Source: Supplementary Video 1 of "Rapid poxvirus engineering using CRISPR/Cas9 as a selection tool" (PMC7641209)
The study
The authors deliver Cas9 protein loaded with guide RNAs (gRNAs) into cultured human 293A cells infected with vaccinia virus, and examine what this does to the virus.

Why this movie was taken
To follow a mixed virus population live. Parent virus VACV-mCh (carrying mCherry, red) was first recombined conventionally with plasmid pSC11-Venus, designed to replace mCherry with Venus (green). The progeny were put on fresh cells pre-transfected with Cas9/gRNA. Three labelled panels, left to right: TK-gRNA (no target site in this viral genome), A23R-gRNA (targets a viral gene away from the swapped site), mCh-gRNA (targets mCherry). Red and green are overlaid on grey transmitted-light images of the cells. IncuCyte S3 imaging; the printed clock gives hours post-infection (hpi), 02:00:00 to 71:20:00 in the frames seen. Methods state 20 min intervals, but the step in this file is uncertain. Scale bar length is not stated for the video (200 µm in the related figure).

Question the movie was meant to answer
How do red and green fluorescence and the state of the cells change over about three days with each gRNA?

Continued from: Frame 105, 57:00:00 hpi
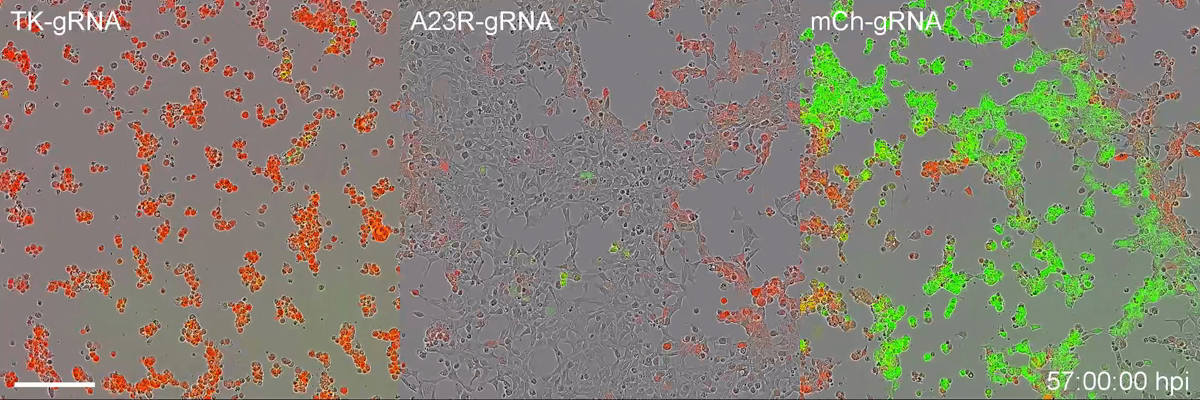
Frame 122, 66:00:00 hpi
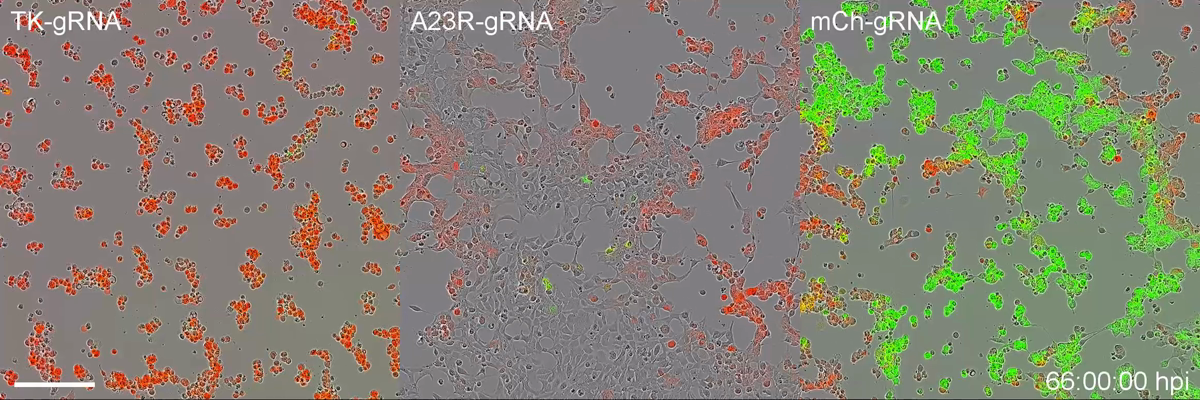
Parent-type virus is now breaking through faster in the A23R-gRNA well. From about 57:00, mCherry rises in still-spread cells along one side of the surviving monolayer, roughly tripling its area there by 66:00. It then marks a network of contracting cells with new bare gaps among them, while older mCherry groups brighten and pull into cords. This sequence of expression then retraction favours renewed infection over transfection stress alone. Decaying Cas9, poorly transfected cells or escape mutants could explain it. The few Venus cells found no focus, perhaps because this guide gives them no advantage and they are rarer. Weak mCherry now also marks the spread strip above the central gap, but the monolayer below it still holds.

In the mCh-gRNA well, Venus virus has nearly run out of hosts: its labelled area no longer grows, and its last spread strip contracts into a narrower, brighter band. Cells with mixed signal multiply along its mCherry border, about threefold in area from 57:00 to 66:00 and most clearly by 61:20. Coinfection is likely, though retracting cells piling together could also overlap the reporters. TK-gRNA clumps continue only a slow contraction.

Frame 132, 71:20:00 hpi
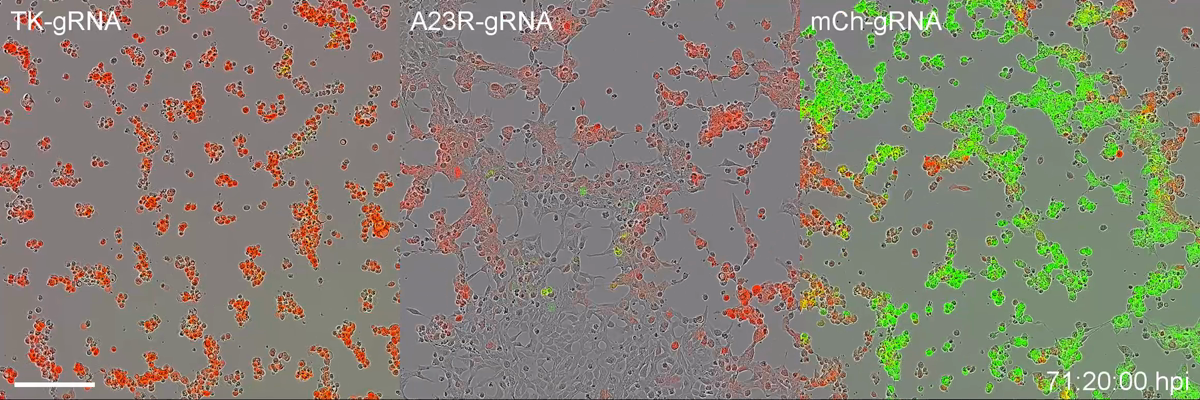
In the A23R-gRNA well, parent-type breakthrough is closing in on the central monolayer. The older mCherry-positive side contracts into a thicker cord that extends downward along the monolayer, its labelled area growing by about half since 66:00. The weak mCherry already present in the strip above the central gap strengthens a little, while cells there stay partly spread. The bare central gap widens, increasingly separating this strip from the cells below. Many cells bordering the gap carry little mCherry, so they may be contracting early in infection, before much reporter accumulates, or being pulled by infected neighbours. The lower monolayer remains spread and mostly unlabelled, so at least part of the culture is still free of visible spread: this guide has delayed infection rather than cleared it. The few Venus cells shift without founding a focus, as expected if cutting favours neither genome.

In the mCh-gRNA well, the last Venus strip and its mixed border only retract a little further. With few spread hosts left, Venus virus has outgrown but not eliminated parent virus. TK-gRNA clumps are almost unchanged.

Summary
Vaccinia copies its genome in the cytoplasm and spreads cell to cell. Here preloaded Cas9 appears to decide which genomes amplify, and mCherry and Venus report their expression. By 5:40 hpi scattered cells in all wells express mCherry, so early expression precedes or survives any cutting.

From about 9:40 TK-gRNA cells, where neither genome should be cut, surge in mCherry, peaking near 20:40. By 24:20 nearly all are labelled and contracted into clumps, leaving few hosts for the rare Venus virus.

In the other wells mCherry rises until about 9:40–10:40, then dims. In the mCh-gRNA well Venus-positive cells appear from about 7:00, form foci by 24:20, and advance until their area levels off near 57:00, as cells behind the front contract and open gaps. Parent virus also regains ground: mCherry patches grow beside the foci from about 17:40 and on the far side of the well after 31:00.

The A23R-gRNA monolayer largely holds through 48:00, although mCherry-lined gaps open from about 31:00. mCherry and contraction then invade it faster from about 57:00. Its lower part remains spread at 71:20.

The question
The movie answers the question clearly for reporters and cell state, but only partly for mechanism. With TK-gRNA, mCherry dominates and cells are contracted by 24:20; they then round up further, and the labelled area falls by about half by 71:20. With A23R-gRNA, both reporters stay sparse and most cells remain spread at 48:00, but mCherry-labelled damage is extensive by 71:20. With mCh-gRNA, Venus foci at 24:20 become the dominant population at 48:00 and 71:20, with mCherry patches remaining. This supports selection for virus lacking the target. However, we see one field per well, apparently unequal early mCherry, and neither DNA cutting, virus titre nor recombinant genotype. Venus dominance is enrichment, not purity.

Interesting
1. mCherry rises and then fades in the A23R and mCh wells. Cores may shield genomes during early transcription, with Cas9 acting after uncoating. The pattern is clear, the mechanism moderately likely. Blocking replication with AraC in TK-gRNA cells would test whether early expression alone gives this curve; timed PCR across the cut sites would show when cutting occurs.

2. Restraint of parent virus fails late in both targeted wells: gradually from about 31:00, and faster from about 57:00 with A23R-gRNA. Cas9 protein may decay, some cells may lack it, or viruses with mutated target sites may escape. The breakthrough is clear, its cause unknown. Sequence late virus at the target, re-challenge fresh Cas9-loaded cells with it, and measure Cas9 over time.

3. Venus and mCherry territories keep a fairly sharp border at 57:00, although mixed cells are already present, and mixed signal then spreads about threefold by 66:00. Superinfection exclusion may delay but not prevent coinfection; cell overlap is an alternative, so confidence is low. Staggered infections with the two viruses, followed by confocal imaging and single-cell genotyping, would separate these.

